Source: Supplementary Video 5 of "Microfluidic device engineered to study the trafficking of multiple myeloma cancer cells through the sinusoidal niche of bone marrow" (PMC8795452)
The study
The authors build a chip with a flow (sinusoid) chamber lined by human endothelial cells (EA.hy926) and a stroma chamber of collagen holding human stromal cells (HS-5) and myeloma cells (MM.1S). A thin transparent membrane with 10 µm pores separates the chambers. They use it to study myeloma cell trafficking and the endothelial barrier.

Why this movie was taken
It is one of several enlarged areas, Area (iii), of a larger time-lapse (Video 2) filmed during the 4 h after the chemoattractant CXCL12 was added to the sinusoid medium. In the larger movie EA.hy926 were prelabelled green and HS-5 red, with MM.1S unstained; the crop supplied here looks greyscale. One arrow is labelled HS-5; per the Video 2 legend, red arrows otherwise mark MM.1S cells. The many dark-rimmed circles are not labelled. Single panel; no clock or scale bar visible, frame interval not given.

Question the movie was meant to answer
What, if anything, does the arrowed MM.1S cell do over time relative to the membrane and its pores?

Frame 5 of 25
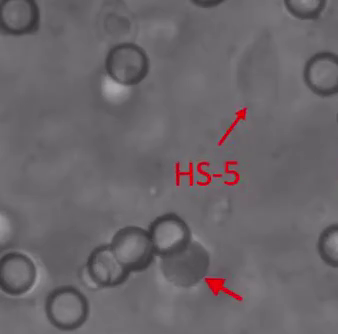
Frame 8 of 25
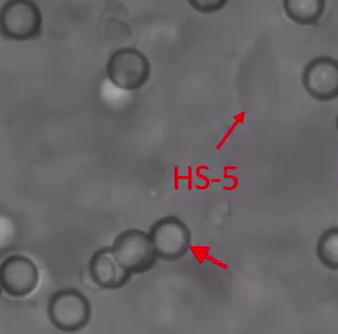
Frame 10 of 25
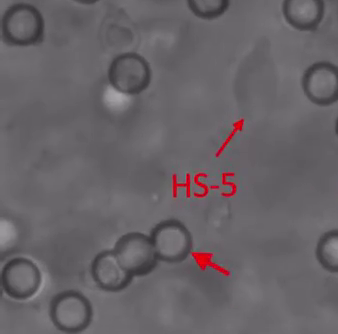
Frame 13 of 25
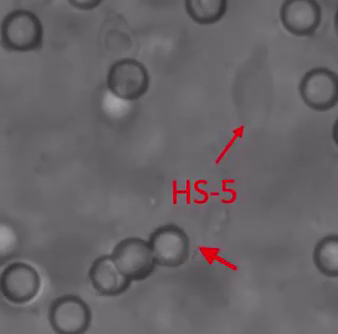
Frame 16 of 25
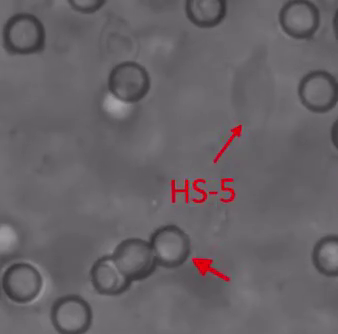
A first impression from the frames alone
Two-speed pore encounter: the cell disappears within one interval, then about 1.5 to 2 h pass with almost no outline before activity resumes. Frames: the round cell is clear at the rim in frame 5 and gone in frame 6. The opening then stays round and nearly uniform, only slightly greyer, until shading builds in frames 15-16 and an outside crescent appears in frame 17. The overview timing in the notes (10 min per frame) makes the quiet phase roughly 90-110 min. Inference: if this is one cell, entry is fast and leaving is slow, so the slow step lies inside or beyond the pore. Candidates are a nucleus lodged in the pore, endothelium covering the exit, or loss of polarity once CXCL12 is equal around the cell. A pore only slightly narrower than the cell should not by itself hold it this long. Alternatively, the first cell left the plane and a second arrived later.

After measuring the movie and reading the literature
Cancer cell vanishes at pore, outline appears later
A round cell beside a membrane pore disappears within one 10-minute interval, the pore then looks nearly empty for about an hour, and a cell outline later appears in and beside that pore, but the movie cannot show whether it is the same cell.

The tests that would decide this (one labelled cell followed through depth, a nuclear label, a movie without CXCL12) cannot be run here, and the one further test that could be run partly counts against the claim.

The abrupt loss is real. A round dark cell sits against the end pore of a three-pore chain in frames 1-5 and is gone in frame 6. Video 2, the same field at another focus, loses it between 00:40 and 00:50, so a focus jump is unlikely.

The quiet phase is shorter than claimed. In frames 6-11 the lumen is as bright as an empty control pore (ratio 1.03 to 0.98). It fluctuates from frame 12, an outside crescent appears in frame 17 and clear inner outlines in frames 20-23. That is about 50-70 min nearly featureless; 110 min is only the delay to the crescent. Nor is the return of activity steady: texture dips at frames 19 and 24, and the earlier ring in Video 2 is noisy, with one control pore darkening too.

The same order occurs at 2 of the 3 pores the authors present as transmigration (Videos 4 and 5, not 6). In Video 4 the pore becomes featureless again in frames 18-25. No cell is seen leaving either pore, so 'slow leaving' is unsupported.

Is it one cell? I checked 9 unarrowed pores. One, in Video 3, gains the same inner outlines and outside lobe although no round cell was seen leaving that spot. Late outlines therefore do not require an earlier visible cell, but they are uncommon. The arrowed pores were chosen by the authors, which weakens that contrast. The medium was renewed every 10 min, so a loose cell could have washed away between frames. One persistent cell and replacement stand at about 45% each. Nucleus, endothelial cover and lost polarity are all untested.

A side finding: the arrowed cell lies over a green patch although myeloma cells were unstained, and the patch outlasts the cell. It is most simply an endothelial cell at the same place.

The paper calls this transmigration but gives no entry or dwell times in the passages, legends and figures I read. The nearest paper opened, PMC6627020, shows slow pore negotiation by labelled tumour nuclei; a pore of this size resembles its loose condition. What is left as new is the timing of one sequence at two pores, without identity. Labelled depth stacks every minute would settle it.

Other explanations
1) The first cell detached, crawled off or crossed at once, and another cell arrived later (about 45%, not separable from the first). For: empty-like brightness in frames 6-11; Video 3 top pore gains outlines and a lobe with no visible first cell; the medium reservoir was replenished every 10 min, so washing off within one interval is possible (inference; the cell's side is not established). Against: no second cell is seen approaching; same order in Video 4.
2) Focus change or drift (under 5%). For: drift and scale change exist (anchor spread up to 4.8 px). Against: neighbouring pores stay sharp across frames 5-6 and both views lose the cell.
3) The arrowed body is itself a green endothelial cell that rounded and then spread (about 5%). For: it coincides with green, and MM.1S were unstained; a blurred shadow remains. Against: green persists at similar peak after the disc goes.
4) Lodged nucleus, endothelial cover or CXCL12 equalisation: untested causes. Medium replacement was meant to keep the gradient, weakly against equalisation.

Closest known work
Nearest opened: PMC6627020 (passages): tumour nuclei in confining pores show slow pore negotiation then fast release. Same: a slow step at a pore. Differs: labelled nuclei, 10 and 75 square micrometre pores, 4-5 min imaging, no endothelium. A 10 micrometre round pore is about 79 square micrometres (geometry), like their loose case.
PMC8795452 (source, opened): same event, no timing.
PMC4183660 (opened, passages): breast cancer cells incorporate into endothelium in 40-60 min on average, melanoma about 15 min; no membrane pore, opposite direction.
PMC5896979 (opened, passages): nuclear transit times, including a failed then repeated attempt.
PMC8157058 (opened, passages): lamin A/C knockdown gave no advantage at endothelial barriers.
PMC7802348, PMC11057410: abstracts only.
Left as new: only the timing of this sequence at two myeloma-chip pores, without identity.

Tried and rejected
Whole-frame registration of Video 2: first attempt failed, second appeared clipped (last 7 shifts identical); local tracking used instead. Lumen residual with free centre fit jittered; replaced by anchored centre. Lumen/neighbour ratio does not tell filled from empty in Video 4 (0.77 in frame 1 and after), so a plain bright pore does not prove emptiness; in the main movie the ratio does drop at the visible outlines in frames 21-23. Automatic ring search hit its limits and was dropped. Video 6 bottom-left pore was excluded from the base rate because it leaves the image. A 'green MM.1S' reading was rejected since green outlasts the cell.

